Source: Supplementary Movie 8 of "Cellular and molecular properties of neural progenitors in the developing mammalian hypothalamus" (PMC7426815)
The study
The authors look for the progenitor cells of the developing mouse and human hypothalamus, using dye labelling, live imaging of slices, lineage tracing and single-cell RNA sequencing.

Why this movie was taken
It is part of the lineage tracing. Mouse embryos carry Nestin-Cre and the chromosome 11 MADM cassettes, a system in which dividing progenitors can restore EGFP, tdTomato or both in their daughter cells, so related cells can be followed by colour. Only green signal is seen in the frames shown. It is a live brain slice filmed by time-lapse microscopy; slices for live imaging in this study were 300 µm thick and mouse slices were from about E12.5. Single panel; the clock is h:min, from 00:00 to 09:00 in 37 frames, about 15 min apart. Arrowheads, solid or open and white or yellow, are the authors' marks on cells they follow. No scale bar is visible, and the ventricle and pial sides are not labelled.

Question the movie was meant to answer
How do the individual cells of a labelled cluster behave over several hours, in shape, position and number?

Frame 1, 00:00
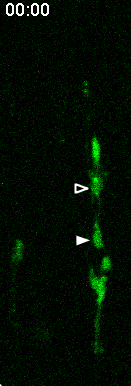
The developing hypothalamus is built from radial glia, progenitors whose cell bodies lie near the third ventricle and whose long fibres reach toward the pial surface. In this and other brain regions, their nuclei shuttle with the cell cycle and they usually divide at the ventricle. Their daughters may remain progenitors, become intermediate progenitors that divide again, or move outward as young neurons, often along the parent fibre. In MADM, Cre acting in a Nestin-expressing progenitor recombines the two chromosome 11 cassettes and restores EGFP, which descendants inherit, so a tight labelled group is probably a clone, though one frame cannot prove it.

At the start, about five or six EGFP-positive cells are stacked in a narrow column, as expected of relatives sharing one radial path. The solid-arrowhead cell is teardrop-shaped and extends a thin process toward the open-arrowhead cell, whose fainter, ragged outline suggests short side processes. Beyond them lies a slender spindle-shaped cell. At the opposite end, crowded bodies, hard to separate, give rise to a long fibre with a small terminal swelling, possibly a radial glial endfoot. A separate cell alongside has a faint parallel process. The following hours will test which cells move, reshape or divide; no division is evident yet.

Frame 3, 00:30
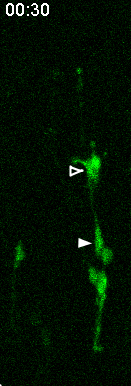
The open-arrowhead cell is moving away from the rest of the cluster while reshaping its processes, as a migrating young neuron might. Its body advances about half a cell length in 30 minutes, while the spindle-shaped body ahead shortens back toward it, until the two form one broad mass. They may be two overlapping cells. Alternatively, the "spindle" could be the swollen leading process of a single cell whose nucleus has now moved into it, which would lower my count by one. In migrating neurons elsewhere, microtubules and actomyosin move the nucleus into such a swelling.

By 00:30, a curved side branch reaches out from the mass, probably an actin-driven probe of its surroundings. Farther ahead, a faint tip advances on a thin thread that may be its leading process.

The solid-arrowhead cell barely moves, so its thin link to the departing cell spans a longer gap. The rounded neighbour now touches its base; the possible endfoot stays put, and no division is evident.

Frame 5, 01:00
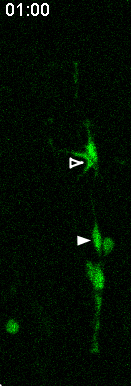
The separate cell beside the cluster behaves like a radial glial progenitor entering mitosis. Its body first stretches and slides along its faint process, then covers about twice that distance in the next 15 minutes and ends as a smooth sphere. If this is one cell, as the shared track suggests, it fits interkinetic nuclear migration: in other neural epithelia, dynein and actomyosin carry G2 nuclei to the ventricle, where the cell rounds up to divide. Division itself is not yet visible.

This probably orients the slice. The ventricle lies on that side, so the cluster's fibre, whose swelling stays anchored slightly farther along, is likely an apical process, and the open-arrowhead cell is heading outward, toward the pia.

That cell tapers into a short leading process, keeps its side branch and trails thin processes behind a single body, favouring my one-cell reading. The rounded neighbour edges outward beside the nearly stationary solid-arrowhead cell.

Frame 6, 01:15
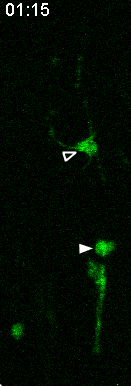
The solid-arrowhead cell abruptly gives up its polarity: in 15 minutes its spindle shortens into a compact, nearly round body, and the thin process toward the departing cell is no longer detectable. Such speed suggests actomyosin tightening the cortex, perhaps as the cell rounds for mitosis. If so, it would be dividing well away from the presumed ventricle, more like an intermediate progenitor than a radial glial cell. A migrating cell pausing between steps could look similar. The dimmer lobe beside it is probably the earlier neighbour, now partly overlapped, so the pair is not evidence of division.

The open-arrowhead cell also becomes less streamlined, but it keeps its processes: its body broadens, the curved side branch reaches farther and fine trailing processes remain. It seems to be exploring several directions while advancing only slightly. Behind these cells, the crowded mass opens into a dim body and a brighter, slimmer one continuous with the fibre, supporting at least two cells there. The separate cell stays round and undivided.

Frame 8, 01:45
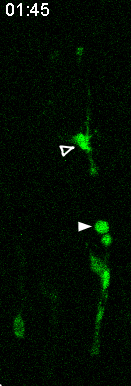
The solid-arrowhead cell keeps its rounded shape and shifts outward by more than a body width, mostly in the first 15 minutes. The smaller body at its side swings behind it, then separates, leaving two smooth, unequal spheres. This could be the end of an unequal division, but a second lobe was already present, so probably the earlier neighbour is simply parting from it. A dying cell might also look this small and round. If the larger sphere is in mitosis, it should soon divide.

The open-arrowhead cell seems to be choosing an axis. Its body rounds briefly, its curved side branch disappears, and a straight leading process becomes clearer while the distant tip creeps ahead. A thick trailing process with a swollen end also grows back, so the cell is now bipolar.

The separate cell, which rounded up where its own faint process had ended, re-elongates on the spot with no visible cleft. It may have left mitosis with its daughters lying over one another, or not have divided. Its place at the end of its process still fits the ventricular side.

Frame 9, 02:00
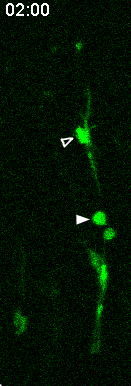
The larger and smaller spheres continue to separate. The solid-arrowhead cell shifts outward by a little over half its width while its companion moves less and slightly sideways, so a narrow gap opens between them. The solid-arrowhead cell stays round apart from a small point facing its companion, perhaps a last adhesion or the start of a new process. Both bodies remain smooth and bright with no fragmentation, which gives no support to the idea that the smaller one is dying. Neither has divided.

The open-arrowhead cell strengthens its bipolar axis. Its leading process thickens and its body advances slightly, while the blunt, swollen trailing process becomes a longer, finer taper, probably as cytoplasm redistributes along a microtubule-supported shaft. A short side spike shows that it is still probing.

The separate cell broadens and becomes ragged, with a faint process pointing outward. It still shows no clear pair of daughters, so its mitosis remains unproven. The fibre's swelling hardly moves, as an anchored endfoot would.

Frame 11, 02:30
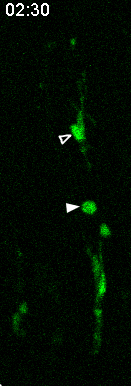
The separate cell now looks like two cells, so it probably divided. Its ragged body broadens into two lobes by 02:15, then resolves into a small rounded body beside a longer, curved one. Together they hold about as much EGFP, relative to the companion, as the single cell did before it rounded, so nothing suggests that a second labelled cell has moved in. The daughters probably overlapped until now, though cleavage was never seen. This favours the ventricle on that side.

The solid-arrowhead cell travels outward by about one body width while still spherical and without visible processes. It has now been round for over an hour without dividing. Mitosis still fits, because other rounded progenitors in this study's slices also take about an hour to divide, although a newly born daughter is possible. Its companion lags, then becomes teardrop-shaped. A thin thread runs from the radial glia-like bodies toward the companion, possibly a pial-directed fibre guiding it.

The open-arrowhead cell briefly forks its leading process, then favours one branch and thickens its base, while its trailing process shortens and fades. Its body advances only slightly, so cytoplasm may be flowing forward before the nucleus follows.

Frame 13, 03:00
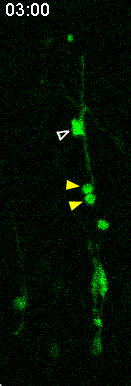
The solid-arrowhead cell divides. It lengthens slightly along the column at 02:45, as in anaphase, and by 03:00 two equal spheres sit in contact, now marked by two arrowheads. Each is about four-fifths of the mother's width, as expected if her volume were halved. The long rounding thus ended in mitosis. Dividing in mid-column without visible long processes, this cell fits an intermediate progenitor; in mouse cortex these withdraw their apical process before dividing (PMC2398773). A radial glia-like cell displaced from the ventricle is also possible, because a radial glial fibre can thin almost to invisibility in mitosis (PMC5290330). Its daughters separate along the radial path, and their fates are unknown. The earlier companion rounds up again but stays single.

The open-arrowhead cell extends its leading process while its body barely advances. A trailing process, apparently its own, regrows almost to the new pair, and side branches come and go. Behind, the radial glia-like bodies separate into two parallel spindles with their own fibres.

The separate cell's two lobes draw level into one compact outline with processes at both ends. Its total EGFP is unchanged, so two daughters overlapping again is as likely as one cell.

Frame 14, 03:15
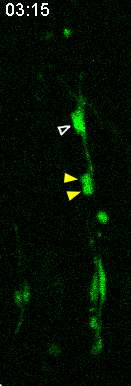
The two new daughters are leaving mitosis and pressing against each other rather than parting. Their spheres flatten into a short column and the notch between them nearly disappears. Daughter cortices in other tissues soften and re-adhere after cytokinesis, which would explain this within 15 minutes. They are probably still two cells, because fusion would be exceptional and the boundary may simply be too thin to resolve. The pair shifts outward by just under one daughter width, but the companion and the open-arrowhead cell shift a similar way, so some of this may be tissue movement.

The open-arrowhead cell elongates into the thickened base of its leading process, while the far part of that process shortens or dims. This looks like the body beginning to follow its leading process. Its trailing process still reaches the pair.

The separate cell again shows two similar lobes, now side by side, with one thin process still running toward the ventricle. This supports a daughter pair moving outward together after a division near the ventricle, though no cleavage was caught. The two radial glia-like spindles become slimmer and clearer.

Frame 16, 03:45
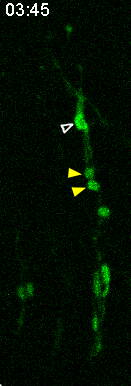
The two marked daughters become distinct again, supporting the view that they flattened together at 03:15 without fusing. They first stretch into a bent column as the one farther from the open-arrowhead cell broadens sideways. By 03:45 a notch separates a rounder, dimmer daughter from a brighter, angular one. They are probably rebuilding their cytoskeletons after mitosis, but these shapes do not reveal their fates. The link to the open-arrowhead cell widens into two faint strands, so a daughter may be growing a process beside the older cell's trailing process. Their small outward shift matches that of the companion and separate cell, so it is probably tissue drift.

The open-arrowhead cell fans its leading process into three fine branches, as if sampling alternative paths. The process base thickens, but the body compacts without advancing, contradicting my 03:15 reading that it was starting to follow.

The separate cell's two lobes remain side by side, strengthening the two-cell reading without proving sisterhood.

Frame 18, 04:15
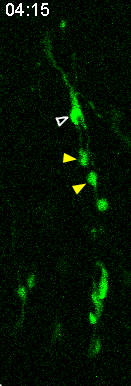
The two marked daughters part and become polarised, each with its own processes, which confirms that they never fused. By 04:00 both stretch into slim, overlapping spindles. By 04:15 a clear gap separates an oval outer daughter from a teardrop-shaped inner one, whose fine process points toward the companion. Only the outer daughter moves beyond the shift shared with its neighbours, so it is probably migrating, perhaps along the open-arrowhead cell's trailing process. One of the two faint strands between them seems to pass beside it; the other may be its own leading process.

The open-arrowhead cell resolves its fan of branches: one becomes a long, thicker leading process, while a side branch first reaches out, then fragments or fades. At 04:00 this branch meets the faint process of another labelled cell entering from the side, so part of its apparent length belongs to that neighbour. Microtubules probably stabilise the chosen branch. Its body still gains no ground on its neighbours. Because the long process curves away from the distant tip, that tip is probably not its end, as I suggested at 00:30.

The separate pair also draws apart, one cell moving outward while the other keeps its ventricle-directed process, strengthening the two-cell reading.

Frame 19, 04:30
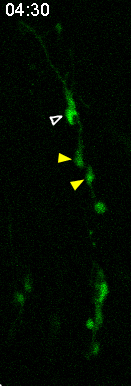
Both daughters are now polarised along the same radial path, and the inner one is catching up. It slims into a spindle and advances against the inward drift shared by the companion and radial glia-like cells, so its tip nearly touches its sister and the gap behind it widens. The fine process it trails toward the companion may be left behind as it moves. At 04:15 only the outer daughter seemed to migrate; now both probably do, although stretching could explain part of the shift. The outer daughter tapers into a single strand reaching the open-arrowhead cell, where two were visible before. This suggests its leading process lies along the older cell's trailing process, though overlap hides which is which.

The open-arrowhead cell extends its chosen leading process by well over a body length, its thin tip curving past the distant spot, which supports the view that the spot is not its end. Microtubule growth probably drives this extension. The body lengthens into the process base, advancing slightly relative to the drift. The companion remains round and undivided.

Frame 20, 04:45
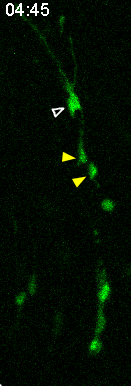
The open-arrowhead cell now seems to be moving its body into the leading process it has been building. Its rear tapers and advances by about a quarter of a body length, slightly more than its neighbours shift, while the body compacts against the process base. Actomyosin contraction at the rear probably helps, although the nucleus is not labelled. The long leading process persists, but a second fine branch is now clear and points toward the distant spot, which has stretched into a short streak. I ruled the spot out as the chosen process's tip, but it may be the tip of this branch.

The strand to the outer daughter fades midway but thickens toward that daughter, suggesting that much of it is her own leading process. The inner daughter shortens into an oval without closing the gap, so her catching up has paused.

At the ventricle-directed end, the presumed endfoot suddenly brightens and rounds as a small body nearby disappears. That body may have moved there, so this may now be a cell rather than an endfoot.

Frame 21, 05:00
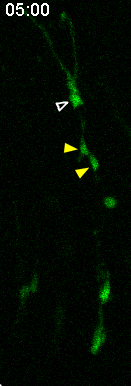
The two daughters are now migrating outward in tandem. Each advances by roughly half a body length, two to three times the companion's shift, so drift cannot explain it. The companion falls behind, still round, and the open-arrowhead cell becomes slightly closer. The inner daughter stretches until her tip meets her sister, while the outer keeps a tapered leading process and extends a short rear spur. They may be following a shared, unlabelled fibre.

The open-arrowhead cell's second branch now curves up to touch the distant spot, which could therefore be this branch's tip, or an older object it has just reached. With both branches maintained, its body elongates into their shared base, probably as the nucleus is pulled forward.

At the ventricle-directed end, the lower radial glia-like spindle and the rounded body become one teardrop on a thin outward process. A soma sliding ventricleward, as in interkinetic migration, would explain this, though two cells could overlap. The separate pair touches again.

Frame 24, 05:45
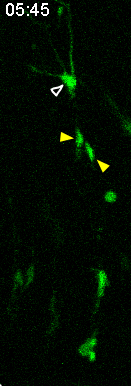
The open-arrowhead cell has just pulled its body into the fork of its leading processes, its clearest somal translocation so far. Its body stays stretched below the fork until 05:30, then within 15 minutes its rear advances two to three times farther than the companion's drift and its soma compacts at the branch point. Elongation followed by a jump suggests that tension built up before actomyosin pushed the nucleus forward. Meanwhile a side branch grows from a spike, the once-favoured curved process fades, and the straight branch thickens and grows past the distant spot, beside it rather than through it, so the spot is probably not this branch's tip.

The daughters slim into parallel spindles and advance about twice as far as the companion over 45 minutes, so their tandem migration continues but more slowly. The strand ahead of the outer one disappears by 05:45 as the older cell leaves.

At the ventricle-directed end, the teardrop broadens, curves and becomes lobed. This is unlike a mitotic sphere; overlapping cells, or one bending around unlabelled tissue, could explain it. The separate pair parts again into two spindles.

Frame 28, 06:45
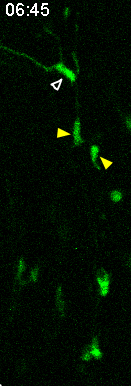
The open-arrowhead cell changes course. Its side branch lengthens beyond the field and thickens at its base, while the straight branch that led at 05:45 thins, breaks up optically and leaves a short stub. From 06:15 the body swings obliquely and stretches into the side branch, which carries the middle branch's origin along with it. Microtubules and cytoplasm are probably being redirected into the new leader, turning the cell away from the radial path. The distant spot stays as the straight branch withers beside it, so it is not that branch's tip.

The daughters now diverge. The outer one regains a thin strand toward the older cell by 06:15, then draws in its dim rear by 06:45, advancing while its sister merely drifts. This strand lies in line with the straight stub, past the older cell's rear, so the two cells' processes may meet here or one fibre may simply pass the soma. The inner daughter instead grows a hooked trailing process.

The companion stays round and undivided. Deeper, the upper radial glia-like spindle shortens and broadens, while the lobed body separates into dim and bright parts, favouring overlapping cells.

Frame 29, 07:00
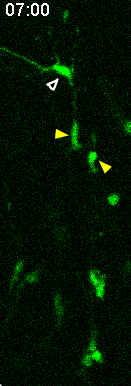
The open-arrowhead cell commits further to its new direction by pulling in its rear. Its front stays near the base of the side branch, allowing for the inward drift shared with the companion, while its back end draws up, leaving a shorter, brighter body, probably through actomyosin contraction. The stub of the straight branch almost vanishes, and the middle branch shrinks to a short spike. A thin strand still runs from the older cell's rear to the outer daughter, in line with what remains of the stub. Two processes lying end to end, or one fibre touching the soma as it passes, would both look like this. The distant spot moves with the drift and does not follow the retracting branches.

The inner daughter gathers her cytoplasm into a rounder, brighter front and keeps her trailing process. A faint swelling on a thin thread appears just ahead, possibly her new leading process, though a gap remains and a dim neighbour is possible. Her sister merely drifts, so neither is clearly migrating.

The upper radial glia-like body develops a notch, suggesting overlapping cells; no division is evident.

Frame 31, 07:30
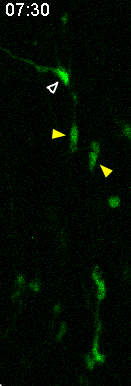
The inner daughter rebuilds her leading side. By 07:15 her rounded body has lengthened outward to join the faint swelling ahead, and by 07:30 this front is a broad, dim lobe while her trailing process is less distinct. This supports the leading-process reading at 07:00, although a dim overlapping neighbour is still possible. Cytoplasm probably spreads into the front first, because her brightest part moves little beyond the companion's drift. Her sister smooths into a simple spindle and only drifts.

The open-arrowhead cell pauses in its turn. It rounds up, then elongates obliquely again without advancing, and keeps the side branch as its leader, now with a slight swelling near the base. A small bead appears on the strand behind it, perhaps cytoplasm left in a thinning process.

Deeper, the upper radial glia-like body loses its dim limb and becomes one curved spindle, so either an overlapping cell left focus or one cell retracted a lobe. A continuous thin process now links it to the lower group, probably aligned fibres. Between the two columns, a dim elongated cell resolves into two small bodies. No rounding came before, so overlapping cells coming apart are as likely as an unseen division.

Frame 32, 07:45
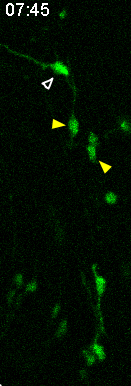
The chain of cells takes a step outward together. Both daughters advance about twice as far as the drifting companion, which remains round and undivided. The outer daughter gathers her cytoplasm into a shorter, plumper body that tapers into the strand ahead and leaves only a faint tail, as expected when the soma moves into its leading process. The inner daughter's brighter part now advances too, which fits my 07:30 idea that her front spread first, although the notch between her two lobes still allows an overlapping neighbour.

The open-arrowhead cell aligns its body with its side branch: its rear swings forward while its front only drifts, probably under actomyosin tension. The strand behind it becomes a continuous curve and the bead disappears, perhaps as cytoplasm spreads along the process.

Deeper, the upper radial glia-like body compacts between two thin processes. The process toward the ventricle seems to split near the lower group, suggesting two fibres running side by side. No division is evident.

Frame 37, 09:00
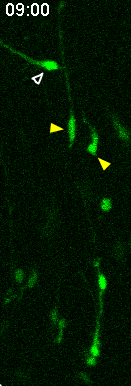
The outer daughter now appears to own a very long process, and the open-arrowhead cell breaks away from that radial path. From 08:00 a thread appears below the distant spot. By 09:00 it runs unbroken from the slimmed daughter, past the older cell, to the spot near the pial-directed edge, so one passing fibre fits better than two processes end to end, and the spot is probably a swelling or tip on it. The daughter may have inherited a fine process that the mother kept through mitosis, or grown along the older cell's abandoned branch. In human cortex, a radial glial fibre fades during mitosis apart from swellings, then thickens again in one daughter while the other grows her own (PMC5290330).

The older cell bends at 08:30 with its rear still against the fibre. Within the last 15 minutes its soma moves about half a body length into the side branch, leaving a faint rear link, as release of adhesion and rear contraction would produce. The fibre, bowed beside this rear at 07:45, is now straight, as if the older cell had been tugging on it.

The inner daughter extends a thin process from her dim front lobe, supporting a single-cell reading; a fine cross-link to her sister's tail shows at 08:00 and 08:30 but not at 09:00. The companion stays round, and the deeper radial glia-like bodies remain joined by a straight fibre. Neither marked daughter divides again.

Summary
Hypothalamic radial glia near the ventricle generate progenitors and neurons that spread outward along radial paths. This probable MADM clone shows cells resembling several of these stages, although no fate marker is present and ventricle and pia are inferred.

The open-arrowhead cell behaves like a migrating young neuron. It leaves the cluster from 00:30, becomes bipolar by 02:00, tests several leading branches, pulls its soma into their fork at 05:45, then follows a side branch from 06:45 and leaves the radial path by 09:00.

The solid-arrowhead cell withdraws its process and rounds by 01:15, shifts outward, and divides into two equal cells by 03:00. These press together at 03:15, separate and polarise by 04:15, and move outward in steps, notably at 05:00 and 07:45. By 09:00 the outer daughter is slender with a long process, while the inner one has a broad body and short process.

The companion stays single and mostly round. The separate cell probably divides near the ventricle: it slides down its process, rounds at its end at 01:00, and is replaced by two bodies that move outward together. A deep radial glia-like cell also slides ventricleward by 05:00; the others remain deep, joined by fibres. Actomyosin and microtubules probably drive these movements, but neither was imaged.

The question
The cells behave individually, even within one cluster: one migrates, branches and turns, one rounds and divides, one stays single, and the deep cells keep radial fibres. The movie answers this clearly for the arrowhead cells. Frames 01:15 to 03:00 show rounding and division, 04:15 shows two separate daughters, and 05:45 to 09:00 show the older cell changing direction. Two marked cells thus become three.

The answer is only partial for the whole cluster. Overlap makes the deep cells hard to count, and tissue drift complicates small movements. The separate cell's cleavage was never caught, although its two bodies hold about as much EGFP, relative to the companion, as the single cell did. Any tdTomato-labelled sisters would be missing from these frames. Clonal relationship and cell fate cannot be read from EGFP alone.

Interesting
First, the solid-arrowhead cell stayed round for about 1.5 hours, moved outward, and divided away from the presumed ventricle. Dividing progenitors away from the ventricle are known in developing mouse and human hypothalamus (PMC9895379). Rounding is long but not extreme: two other progenitors filmed in this study took about an hour. It may be an intermediate progenitor, or a displaced radial glia-like cell; human outer radial glia also move outward just before dividing (PMC7467727). I am confident of the division but not of the identity. A histone reporter would time mitosis, and staining for ASCL1 and radial glial markers would test identity.

Second, the outer daughter ends on a very long process, while her sister has only a short one. Unequal inheritance of a maternal fibre, which would favour a radial glia-like mother, or growth along the older cell's abandoned branch could explain this. Ownership is moderately likely; inheritance is a guess. Membrane labelling and photoconversion of the mother before division would separate these.

Third, the older cell replaced its radial leader with a side branch before its soma followed, perhaps switching to tangential migration. The turn is clear, its purpose uncertain. Wider imaging with a centrosome reporter and local myosin inhibition could test how the branch is chosen and followed.

